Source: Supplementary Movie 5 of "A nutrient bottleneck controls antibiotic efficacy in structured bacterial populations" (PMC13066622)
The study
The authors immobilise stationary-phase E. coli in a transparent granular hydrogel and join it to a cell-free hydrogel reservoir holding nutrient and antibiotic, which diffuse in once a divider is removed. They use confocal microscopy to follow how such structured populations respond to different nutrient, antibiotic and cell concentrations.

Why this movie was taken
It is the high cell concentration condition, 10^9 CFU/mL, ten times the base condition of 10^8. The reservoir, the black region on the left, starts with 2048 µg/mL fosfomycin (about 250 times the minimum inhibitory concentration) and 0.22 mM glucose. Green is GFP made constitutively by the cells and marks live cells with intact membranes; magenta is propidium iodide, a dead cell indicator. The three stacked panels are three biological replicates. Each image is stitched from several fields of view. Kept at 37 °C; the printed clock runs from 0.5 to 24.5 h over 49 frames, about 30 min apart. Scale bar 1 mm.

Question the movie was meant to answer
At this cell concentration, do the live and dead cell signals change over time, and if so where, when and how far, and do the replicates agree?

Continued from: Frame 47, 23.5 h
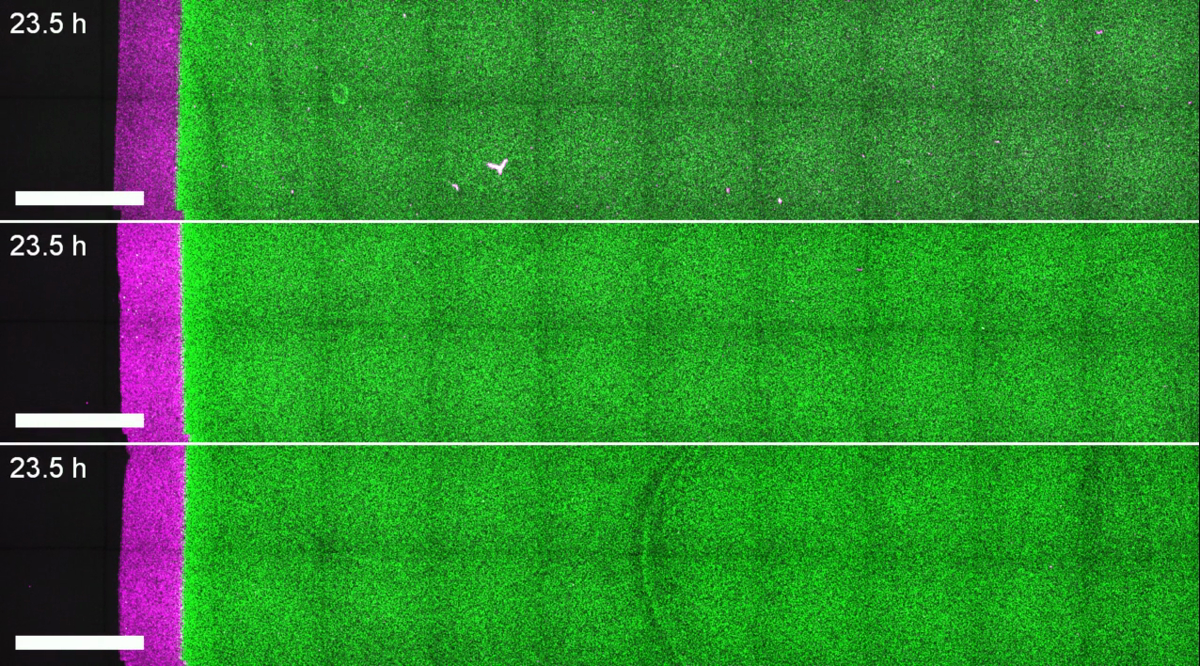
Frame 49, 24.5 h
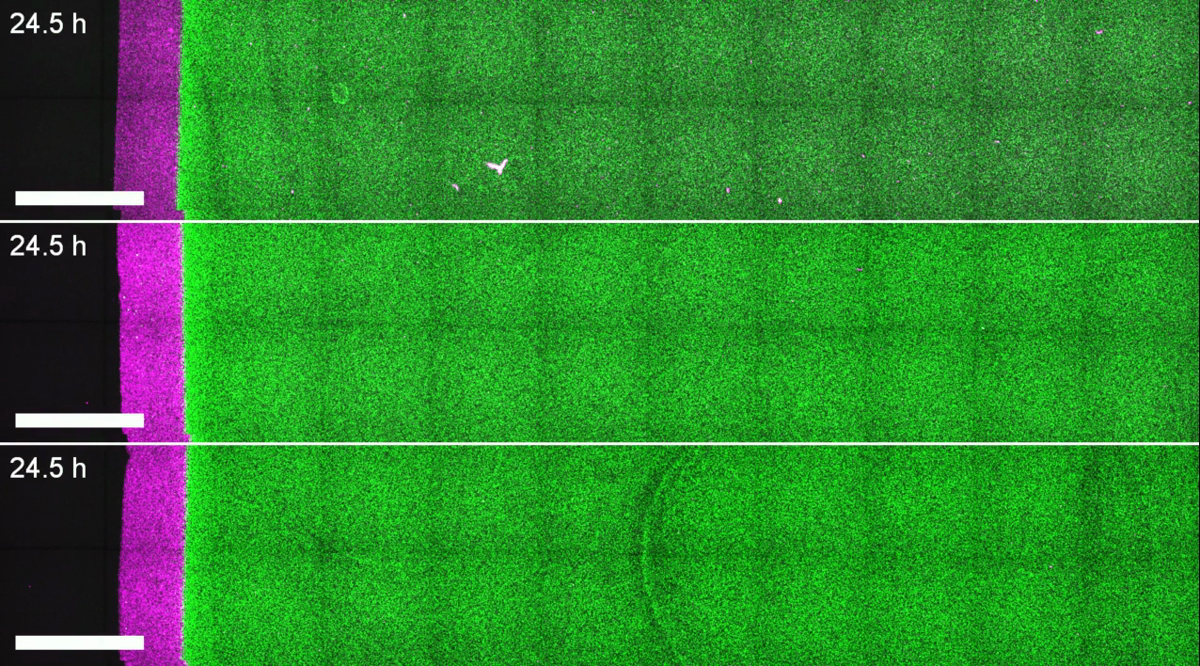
The front cells are still dying in this last hour, though the advance is about one cell spacing. Propidium iodide fills a band 0.50 to 0.51 mm deep in all three replicates, and depth has crept up by roughly 0.01 mm, continuing the same trend in each, so the front has slowed without stopping. The overlap of GFP and propidium iodide persists at the boundary, with the brightest GFP just inside it, which suggests that some cells are still being breached and their neighbours remain active.

Over the run, the replicates agree: death began at the reservoir edge by about 2 h, moved inward as a sharp front and slowed, leaving most of the population intact. Front cells probably intercept the glucose that would make deeper cells vulnerable, so starvation shields them. The first replicate keeps a duller interior, where diffuse propidium iodide rose until about 10 h and then partly receded, without a second dead zone. Within the dead band, a scatter of GFP pinpoints in the second replicate, with few in the others, suggests rare survivors or early regrowth. Glucose and drug levels were not imaged, so this mechanism remains an inference.

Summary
Starved *E. coli* build little new wall, so fosfomycin, which blocks its synthesis, should harm them little until nutrient wakes them. Here glucose and drug enter from the same side, and the cells nearest the reservoir are first to meet both. At 0.5 h live GFP fills all three populations. Edge cells begin admitting propidium iodide at 1.5 to 2.0 h, and by 6.0 h they form a nearly solid dead band about 0.2 mm deep without GFP. Cells at its inner edge then keep dying, so the band reaches about 0.33 mm at 11.5 h, 0.47 mm at 20.5 h and 0.5 mm at 24.5 h. The pace falls steadily, from about 25 to 10 µm per hour, and is roughly diffusive once a lag of two to three hours is allowed for. Cells just ahead of the front have the brightest GFP, probably because glucose restarts protein synthesis before their walls fail. Deeper cells stay intact, probably because front cells intercept the glucose. Two of the paper's other movies support this: at 10^8 CFU/mL, the same drug without glucose produces no dead band, and the same drug and glucose kill to about 4.3 to 5.8 mm. Glucose and drug were not imaged, so the mechanism is still inferred.

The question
Yes. Live and dead signals change reciprocally, but only beside the reservoir. Propidium iodide is absent as a band at 0.5 h, appears as a rim by 2.0 h, and replaces GFP to about 0.2 mm at 6.0 h and 0.5 mm at 24.5 h, about 6% of the visible 8.4 mm. The front is still advancing in the last hour, by about 0.01 mm. The deeper population keeps GFP and gains no second dead zone. The replicates agree closely in front timing and depth. The first has a duller interior, weaker propidium iodide in its band, and a diffuse interior propidium iodide rise, from the start to about 10 h, that then partly recedes; its cause is unresolved. The movie alone cannot establish why deeper cells survive or whether they could regrow.

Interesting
1. Front cells brighten in GFP before dying, and the brightest strip hugs the front throughout. Reactivated protein synthesis is likely (moderately sure); the paper's glucose-free movie shows only a slight brightening at the edge. Denser biomass or swelling is possible. Test with a growth reporter, single-cell imaging and a drug-free control.

2. Propidium iodide near the reservoir edge of the dead band is about a tenth weaker at 24.5 h than at 6.0 h in all three replicates. DNA may be degrading or escaping from lysed cells, but bleaching or focus could explain it (low confidence). GFP signal also rises in the reservoir as cells die, which fits leakage. Test with reduced illumination, late re-staining and a DNA-binding dye in fixed samples.

3. GFP pinpoints emerge inside the second replicate's dead band from about 13 h, reach about ten, and several keep brightening; the third has one or two and the first almost none. Rare survivors resuming growth are likely (moderately sure), because unmistakable GFP colonies grow in the dead band in the paper's 10^9 CFU/mL movie with less drug and more glucose. Reported *in vitro* mutation frequencies of 10^-8 to 10^-7 (PMC7607045) would predict far fewer, so tolerant or heteroresistant cells may be likelier than pre-existing mutants. Here the spots are too small to show division. Test by higher-magnification imaging, and by cutting out the band and plating with and without drug.

